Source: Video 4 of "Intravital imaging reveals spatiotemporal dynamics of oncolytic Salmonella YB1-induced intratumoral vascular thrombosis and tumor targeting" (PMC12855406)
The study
The authors implant a dorsal skin-fold window chamber in nude mice, inject tdTomato-labelled MDA-MB-231 breast cancer cells into the skin fold, give EGFP-labelled YB1 intravenously, and film the bacteria, blood vessels and tumour in the living animal.

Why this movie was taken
It is the normal-vessel case, for comparison with movies of tumour-associated vessels. It was filmed within 30 minutes after systemic administration of the bacteria (the paper gives 5×10^7 cfu for tumour-bearing mice). Single panel, widefield green fluorescence; green reports EGFP-YB1. No separate vessel dye is mentioned, and tumour cells (red) are not shown in this channel. The printed clock runs from 0 to about 3 min 22 s over 296 frames, about 0.7 s apart on average; the exact time since injection at clock zero is not given. Scale bar 100 µm. Unsure: whether this particular mouse carried a tumour.

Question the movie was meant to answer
What is seen of the bacteria in and around normal vessels soon after injection, and do these vessels change or stay the same during the recording?

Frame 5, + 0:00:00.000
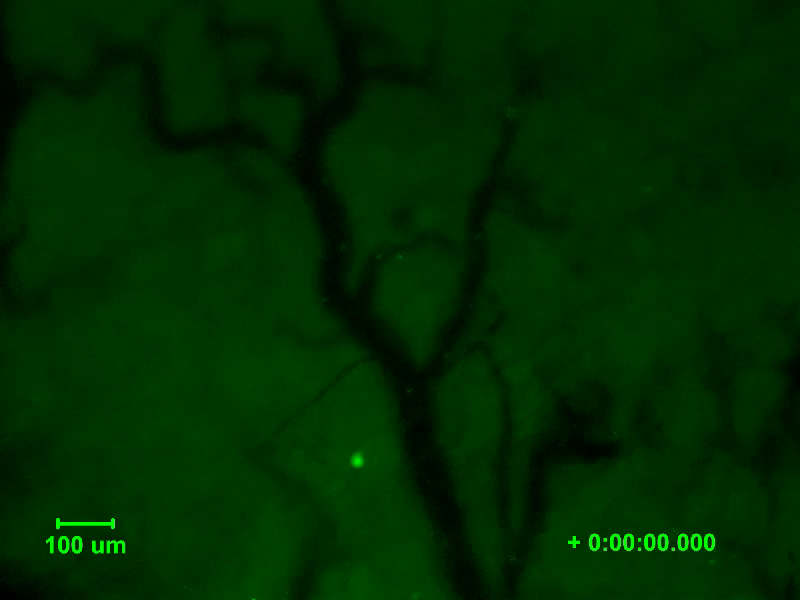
The skin's microcirculation is carrying blood through a branched, apparently intact network, into which EGFP-YB1 was injected less than 30 minutes ago. The vessels appear as dark channels because haemoglobin in packed red cells absorbs light, while the surrounding dermis glows weakly, probably from autofluorescence of collagen and other tissue components. Two large branches join a trunk roughly 70 µm wide, and much finer vessels run off it. The wide, tapering tree suggests venules, with a slender companion that may be an arteriole, but one frame cannot give flow direction.

Normally, endothelium and its supporting mural cells keep blood cells and particles as large as bacteria inside the lumen, while phagocytes, chiefly in liver and spleen, clear bacteria from blood. The experiment asks whether YB1 passes through, sticks to or disturbs such vessels, as a baseline for tumour vessels.

At clock zero the lumens are continuous and sharply dark, with no broad EGFP signal inside or leaking around them. A few faint specks lie on or beside vessels, probably single bacteria or small clumps, either adherent or in transit. One bright spot sits in tissue away from the large vessels; at about 25 µm it is far larger than one bacterium, so it could be a cluster, bacteria within a host cell, or autofluorescent material.

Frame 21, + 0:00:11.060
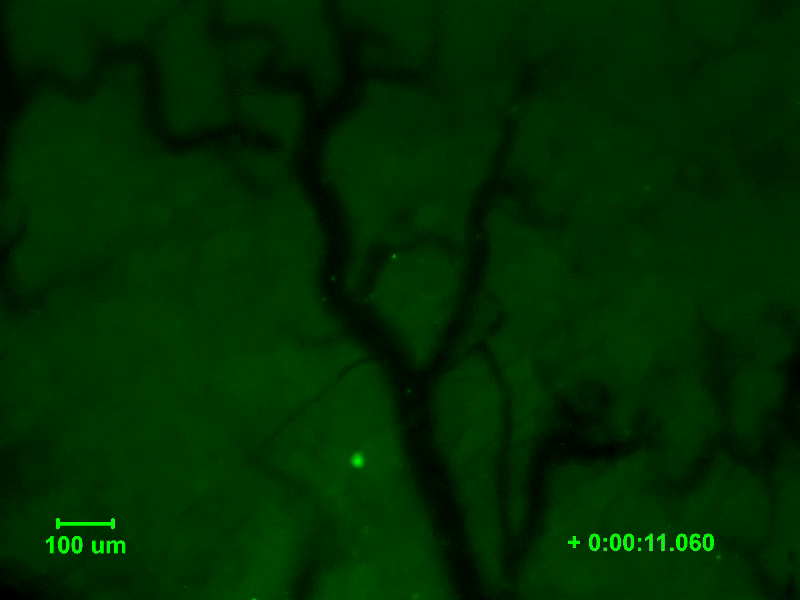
The normal network keeps its shape over these 11 s while EGFP-YB1 specks behave in two ways, some held at vessel walls and others creeping along them. Specks near the main junction, on the right-hand branch, at the upper-left wall and on the small arching vessel stay at nearly the same places in every frame, which in flowing blood suggests adhesion or capillary lodging, though slow flow or cells just outside the lumen could look similar. On the left branch, one bacterium holds for about 7 s, then advances some 50 µm toward the junction in about 4 s and stops again; its continuous path suggests release and rolling, and the direction fits converging venules. Another creeps roughly 70 µm down the arching vessel toward its outlet, at about 6 µm/s, and a third moves slowly along the straight fine vessel to its mouth at the left branch.

Trunk calibre does not visibly change and no EGFP haze spreads outside, so there is no sign of gross leakage. Sharpening of side vessels and fading of one branch's connection to the trunk are probably focus drift, not dilation or closure. The large tissue spot stays put, as expected for something fixed.

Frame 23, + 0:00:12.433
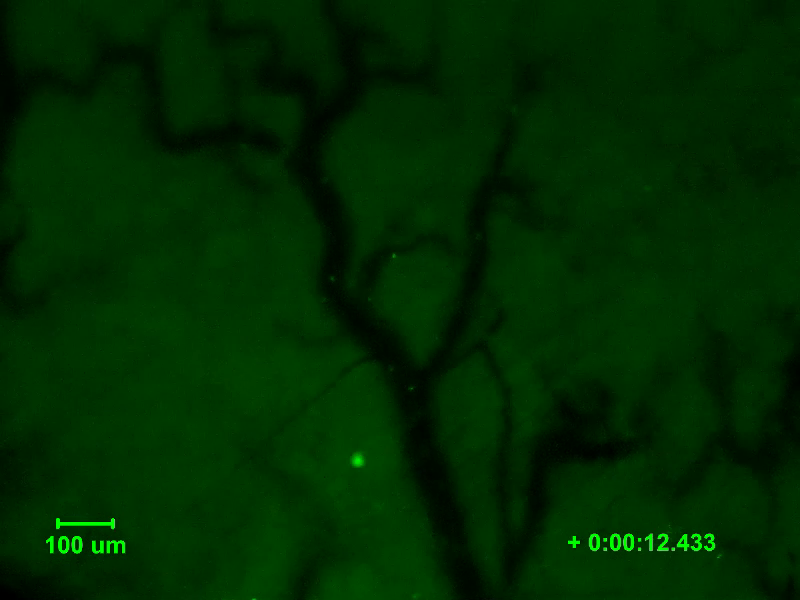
Some EGFP-YB1 are holding their positions against the moving blood, which strengthens the case for retention at the vessel wall. Over 1.4 s, specks on the left branch, the right branch, the small arching vessel and the main junction keep their places. Blood in venules typically moves far faster (about 1.9 mm/s at the centreline of 30 µm mouse muscle venules, PMC4396399), so freely carried bacteria should shift far or blur between frames. Brief adhesion to endothelium, or attachment to a stationary leukocyte, is plausible, but neither is resolved here. The junction speck moves only about 5 µm, too little to call rolling.

A fine vessel is also delivering a bacterium to the larger one: the faint speck that had crept to the mouth of the straight fine vessel slips about 15 µm past it and lies at the left wall of the trunk, about 45 µm from the junction speck. Its slow, wall-hugging entry fits rolling or carriage at the vessel edge better than free flow.

Trunk calibre is unchanged and no EGFP spreads into the dermis, so these normal vessels show no visible dilation or gross leakage.

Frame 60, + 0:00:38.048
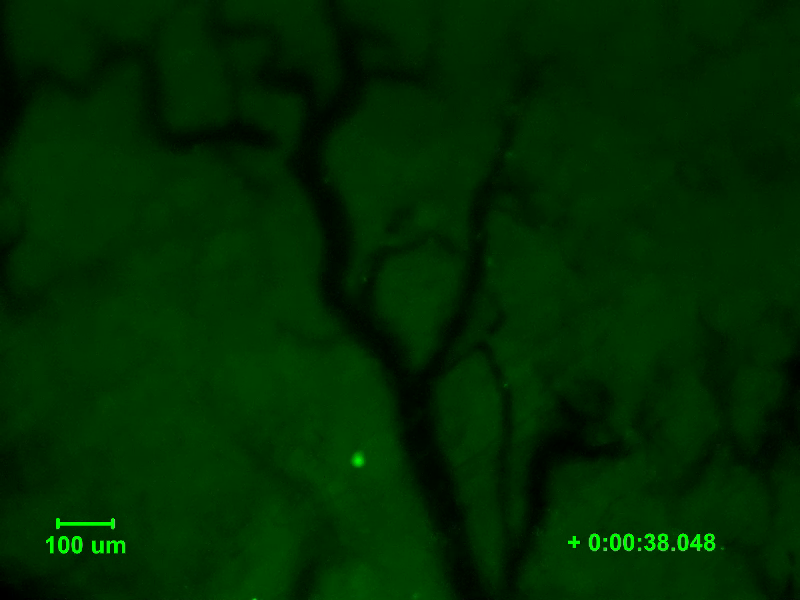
EGFP-YB1 now shows intermediate behaviour: slow travel along the vessel with pauses, more like rolling along endothelium than free flow. A bacterium leaves the junction into the slender vessel beside the trunk at about 14 s, slows from roughly 14 to 8 µm/s, and stops from about 33 s. On the left branch, one advances toward the junction at about 10 µm/s, as expected if that branch drains into the trunk as a venule. Transient bonds to endothelium, carriage by a rolling leukocyte or sluggish flow could explain this speed.

Others are held for longer. The upper-left wall bacterium keeps its place throughout, and faint EGFP stays fixed on the mid right branch. On the arching vessel, the held bacterium shifts only about 20 µm before it leaves its site at about 29 s. At 24 s a new one slides down the upper right branch and is caught at its wall, where it stays. The junction speck, held for about 14 s from clock zero, has gone, so even contacts that look firm can release.

Calibre is unchanged and no EGFP haze appears outside, so these contacts cause no visible vessel response.

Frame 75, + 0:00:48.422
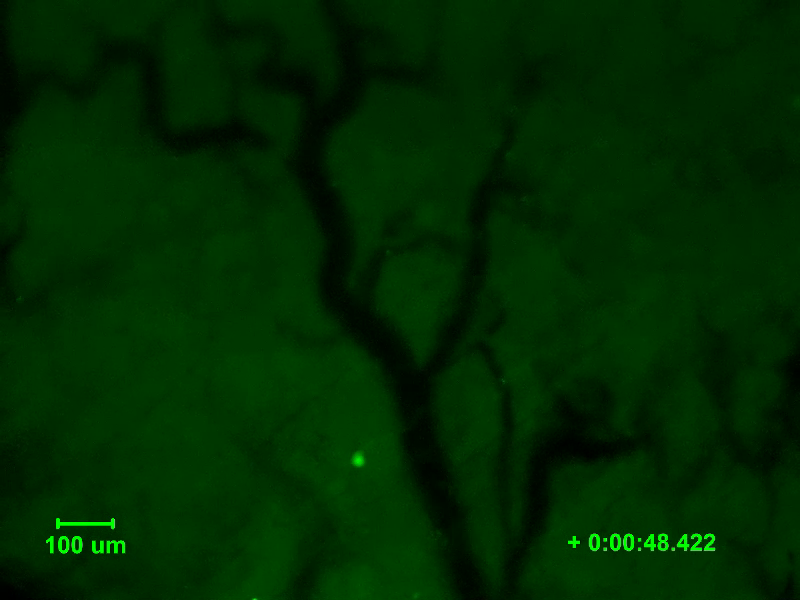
EGFP-YB1 is being held in one small vessel while moving slowly through another. In the slender vessel beside the trunk, the bacterium that stopped by about 33 s stays within about 7 µm of the same spot until 48 s, apparently edging back toward the junction. Halting for about 15 s after its earlier advance suits firmer attachment to endothelium or to a leukocyte. The slight reversal could be leukocyte crawling, stalled flow or local tissue movement.

On the small arching vessel, a speck moves about 30 µm toward the left branch in 2 s, then is lost; another enters along the arch by 44 s and travels the same way. At roughly 16 µm/s, these suggest slow drainage or wall-rolling into that branch.

The upper-left wall bacterium, in place since clock zero, leaves its site at 44-45 s, so attachment there was firm but reversible. The one caught on the upper right branch at 24 s still holds, while two other specks on that branch have gone. Calibre is stable and no EGFP haze spreads into the dermis, so retention still provokes no visible vessel response.

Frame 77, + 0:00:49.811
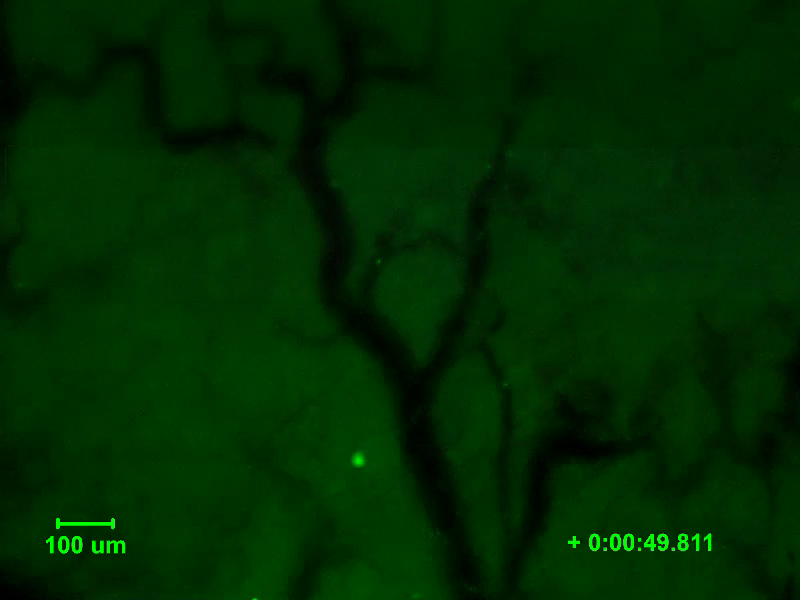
EGFP-YB1 keeps moving through the small arching vessel. The bacterium there advances about 21 µm toward the left branch in 1.4 s, or 15 µm/s, the same pace as over the preceding seconds. This steady, slow passage is what wall-rolling or carriage on a rolling leukocyte would give, and it fits drainage into the left branch. A second faint speck appears briefly near the vessel's mouth and probably belongs to another bacterium.

The upper right-branch wall site keeps its EGFP, supporting firm attachment to endothelium or a leukocyte, while a new speck appears about 40 µm nearer the junction by an unseen route. In the slender vessel, the halted bacterium lies about 8 µm farther from the junction, undoing its slight reversal: probably loose tethering or small flow fluctuations.

A momentary field-wide dimming is illumination, not EGFP loss. Calibre is stable, with no visible leakage.

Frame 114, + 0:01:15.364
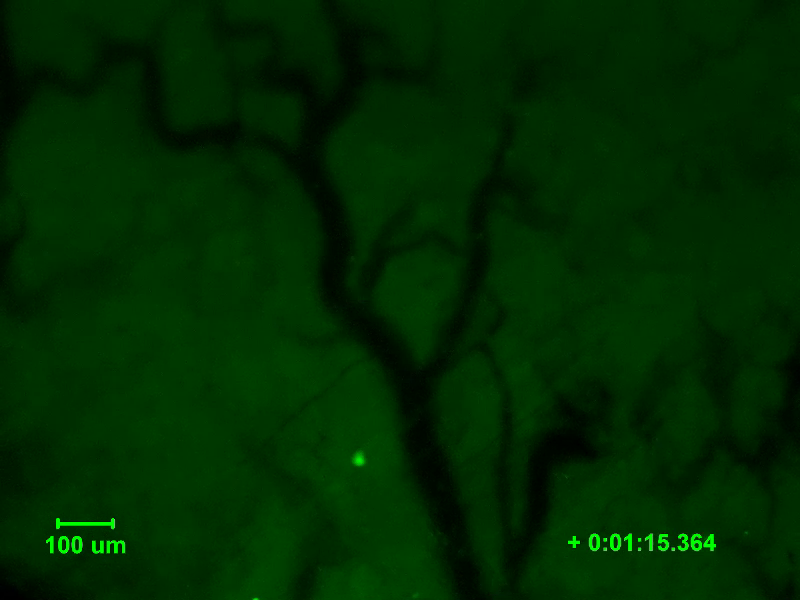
EGFP-YB1 is both let go and held over this interval. In the slender vessel, the halted bacterium keeps its place until about 63 s, then moves on about 75 µm away from the junction by 70 s, at roughly 11 µm/s, before it is lost. Its stop of about 30 s was therefore a reversible attachment or lodging, followed by slow transport. On the upper right branch, the bacterium caught at 24 s still holds after about 50 s, so some contacts are much firmer than others.

Elsewhere, EGFP-YB1 still travels slowly. In the arching vessel, a bacterium reaches the mouth at 54 s, and on the left branch a speck advances about 70 µm toward the junction between 71 and 75 s. If the latter is one bacterium, both move at 15-17 µm/s, which favours wall-rolling or leukocyte carriage over free flow. A speck at the junction at 58 s is gone by 62 s, while faint EGFP stays on the mid right branch.

The upper-left vessel's link to the trunk reappears as a lower-right branch fades, probably focus drift, though altered red-cell filling is possible. Main calibres hold, without EGFP haze outside.

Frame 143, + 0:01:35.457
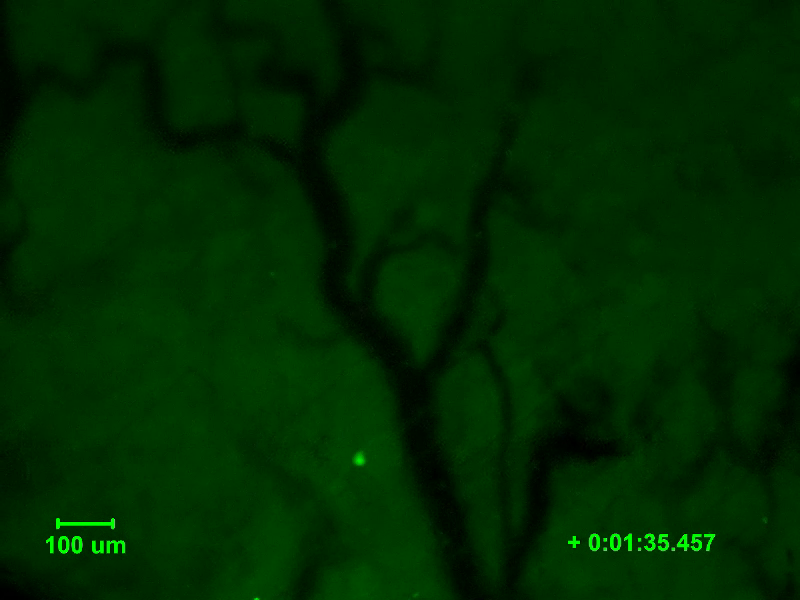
A fine vessel too thin to see clearly is now carrying an EGFP-YB1 bacterium and then holding it. In the dermis left of the left branch, about 75-100 µm from its wall, a faint speck moves some 50 µm along a curved path between 1:17 and 1:22, at about 9 µm/s, and then stays in place to 1:35. Travel along a narrow curve followed by a stop suggests transport and lodging in a dermal capillary, or adhesion there, better than escape through endothelium.

On the upper right branch, the wall-attached bacterium still holds. Faint EGFP on the mid right branch also keeps its place, as it has since the start, so it is better read as one fixed object, an adherent bacterium or autofluorescent material, than as repeated catches. Specks on the left branch and near the arching vessel's mouth are brief, so many contacts still look temporary.

The lower-right branch looks longer and darker while the straight side vessel off the trunk fades; opposite changes at once fit focus drift better than dilation or closure. The trunk and main branches keep their calibre, with no EGFP haze outside.

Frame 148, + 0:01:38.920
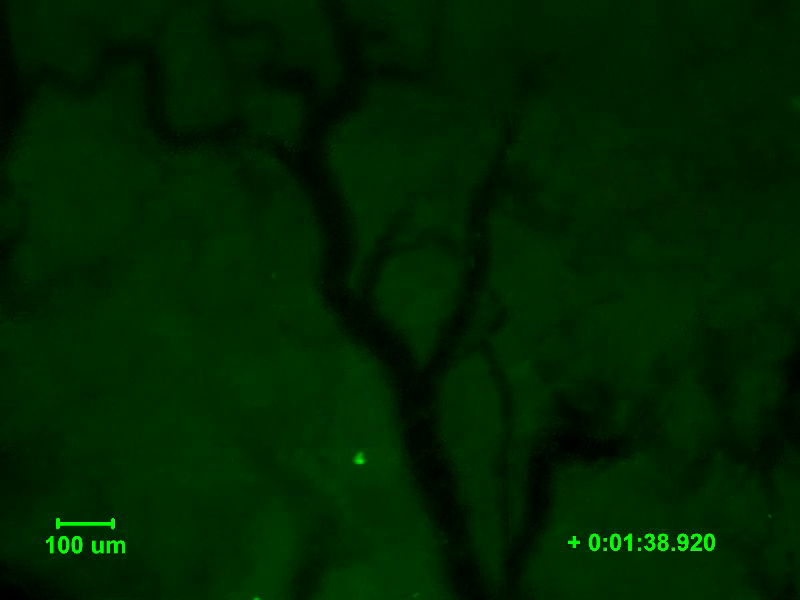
EGFP-YB1 is still both held and slowly carried in these normal vessels. The bacterium left of the left branch keeps its place for another 3.5 s, about 17 s in all, so lodging in or adhesion to an unseen capillary, along which it appeared to arrive, fits better than passing flow or free tissue. A faint speck near fine vessels at the far right shifts by less than about 10 µm.

On the left branch, one speck appears to creep about 30-35 µm toward the junction in under 3 s, then is lost. At roughly 12 µm/s this matches earlier slow passages, probably wall-rolling or leukocyte carriage, if it is one bacterium. The upper right-branch bacterium holds, faint EGFP stays on the mid right branch, and a second faint speck now lies about 50 µm nearer the junction, by an unseen route.

The arching and slender vessels lose contrast as the whole field dims, so this is not vessel closure. The trunk and main branches keep their calibre, and no EGFP haze spreads into the dermis.

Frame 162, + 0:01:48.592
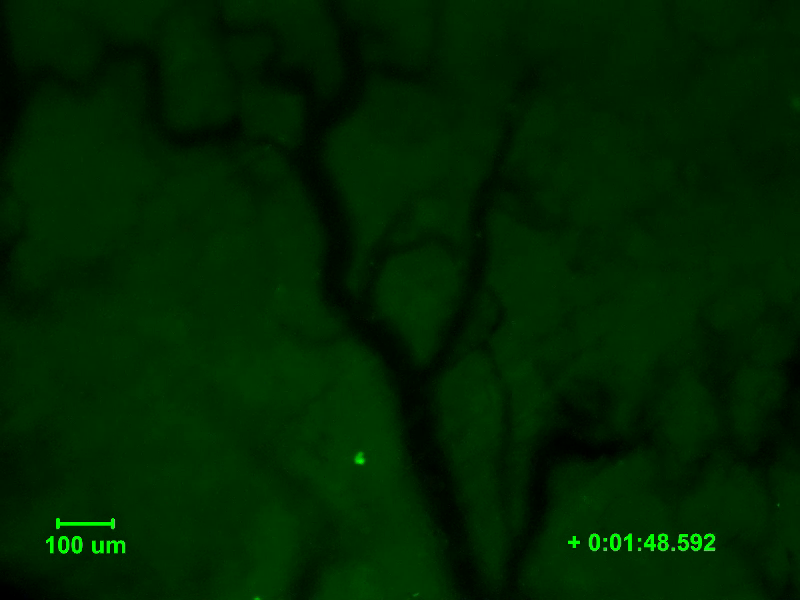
Capture and release of EGFP-YB1 exchange places over these 10 s. On the upper right branch, the bacterium held since about 0:25 slides off at 1:44, ending a stay of about 78 s, the firmest contact so far that has a visible beginning and end. At about the same time two others are caught on the left branch, one at its left wall from 1:43 and one just past the arching vessel's outlet from 1:44. Strong but reversible attachment to endothelium or to an arrested leukocyte would give both.

The bacterium left of the left branch holds until about 1:46, roughly 24 s in all, then lies some 25 µm farther along by 1:48. The large tissue spot has not moved, so tissue motion does not explain this. A fine vessel now resolved nearby curves from the left branch toward this site, which supports lodging in a capillary and a short step along it.

At the far right, a speck shifts about 25 µm, perhaps creeping along fine vessels or aboard a leukocyte. Another starts down the arching vessel. The main vessels keep their calibre, without EGFP haze outside.

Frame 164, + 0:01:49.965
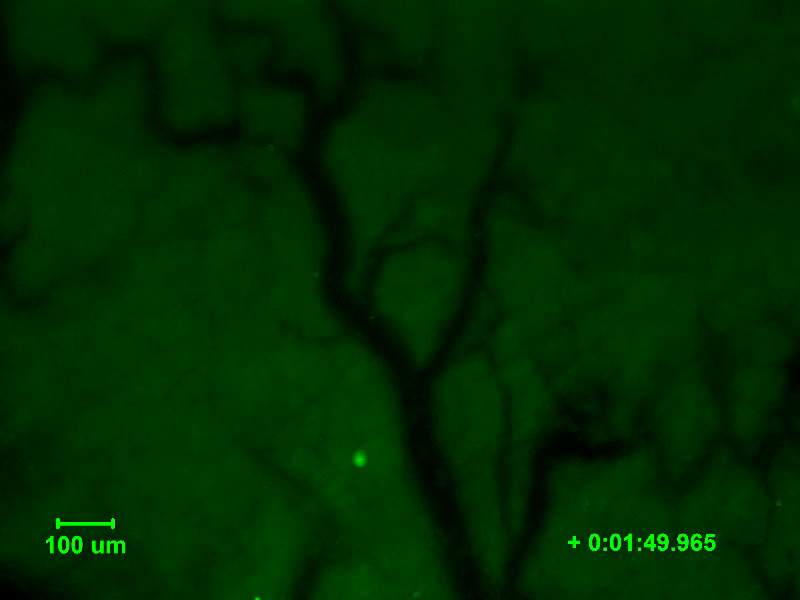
EGFP-YB1 stays caught at the left branch while another bacterium drifts slowly down the arching vessel toward it. The speck just past the arching vessel's mouth, on the junction side, and the one on the opposite wall of the left branch keep the places they have held for about 6-7 s. Both look brighter as the illumination recovers, so they are continuing attachments to endothelium or to arrested leukocytes, not new arrivals. The bacterium in the arching vessel is faint in these frames but lies close to its previous position, still about 70 µm short of the outlet, so no fast passage into the branch needs to be assumed.

The bacterium in the fine vessel nearby also dims without a clear change of place. The mid right-branch EGFP is faint, while the far-right speck holds its place.

Fading of the upper right branch and sharpening of far-right vessels suggest focus drift. The main vessels keep their calibre, without EGFP haze outside.

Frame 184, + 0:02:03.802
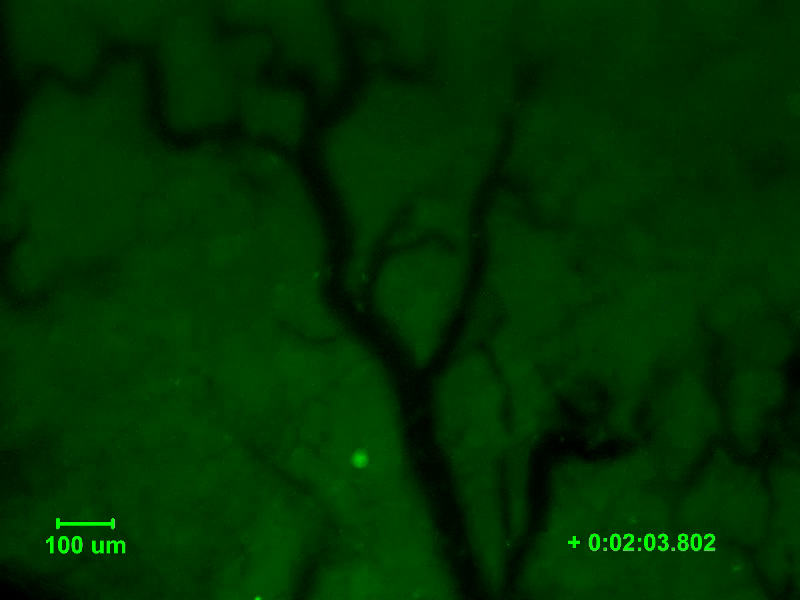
EGFP-YB1 is held at one venule wall while others creep through small vessels at a few micrometres per second. On the left wall of the left branch, one bacterium keeps its place for the whole interval, about 21 s since its capture, whereas the one just past the arching vessel's mouth is released by about 1:55, after some 11 s. In the arching vessel, a bacterium covers only about 25 µm in 14 s; by 2:04 it is nearing the outlet, and a second appears in the mouth itself. In the lower slender vessel, another moves roughly 40-50 µm away from the junction, about 5 µm/s on average. Near the upper-left vessel's link to the trunk, a speck shifts about 25 µm. Such slow movement suggests loose attachment or carriage by a leukocyte.

The bacterium in the curving fine vessel stays where it stopped after its 25 µm step, so that step ended in a second lodging. Higher in the slender vessel, the dark column shows a gap of about 40 µm by 2:02 that stays put, so a dip in depth or stalled plasma fits better than a flowing cell-free stretch.

The upper-left link darkens again, probably focus. Main calibres hold, without EGFP haze outside.

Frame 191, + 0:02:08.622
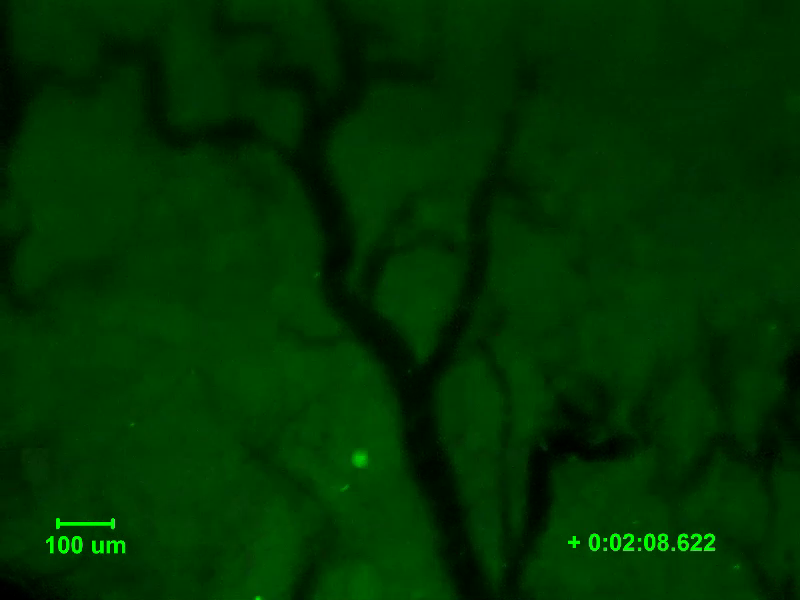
EGFP-YB1 now passes from a small vessel along the larger branch toward the junction. A bacterium that appeared in the arching vessel's mouth can be followed down the left branch to just above the fork, about 140 µm in under 5 s. At roughly 30 µm/s, with no long halt, wall-rolling or leukocyte carriage fits better than free flow in a venule this wide. The slower bacterium behind it in the arching vessel stays near the outlet, then is lost. The left-wall site keeps its EGFP throughout, so firmer retention coexists with slow transport.

In the dermis to the left, a speck drifts about 110 µm away from the left branch, slowing to 10-15 µm/s. Another, elongated one appears beside the large tissue spot and moves about 40 µm in 1.4 s. Both probably travel in unresolved capillaries rather than through tissue.

The slender vessel's gap has largely filled, so my plasma or depth explanation remains unsettled; refilling with red cells or focus could explain it. Main calibres hold, with no EGFP haze outside.

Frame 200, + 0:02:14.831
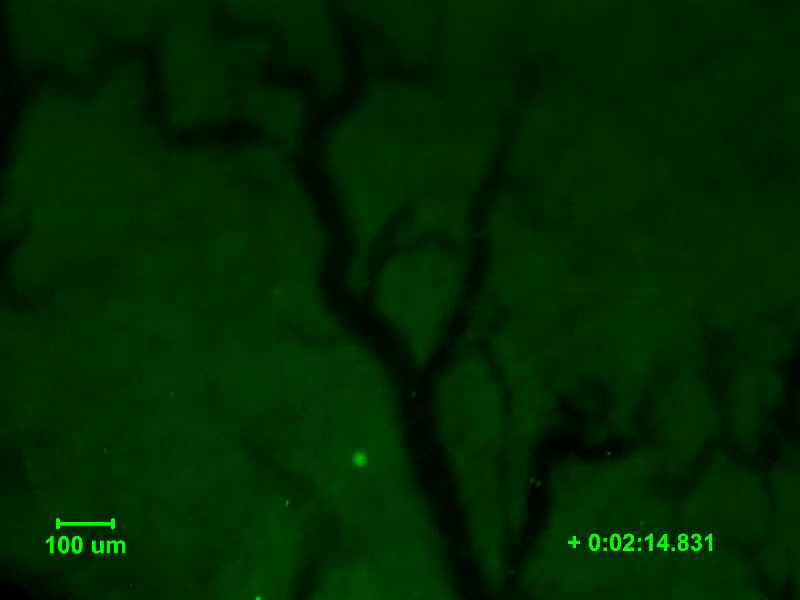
EGFP-YB1 now shows slow, wall-guided movement in several vessels at once. The bacterium above the fork enters the trunk but covers only about 40 µm in 6 s (roughly 7 µm/s), well below its earlier 30 µm/s, which suggests stronger tethering to endothelium or to a rolling leukocyte.

In the lower-right branch, EGFP creeps about 60 µm down the wall from the bend and ends as two close specks. Another speck moves about as far along the horizontal limb, away from the same bend, and slows at the end. At about 10 µm/s in opposite directions, these may follow an inflow near the bend, overlapping vessels or leukocyte crawling.

The left-wall site is empty by 2:14, so that retention was also temporary. The speck beside the large tissue spot travels about 110 µm away in 4 s, consistent with an unseen capillary.

Fine vessels sharpen while the upper-left link fades, probably from focus. Main calibres hold, without EGFP haze outside.

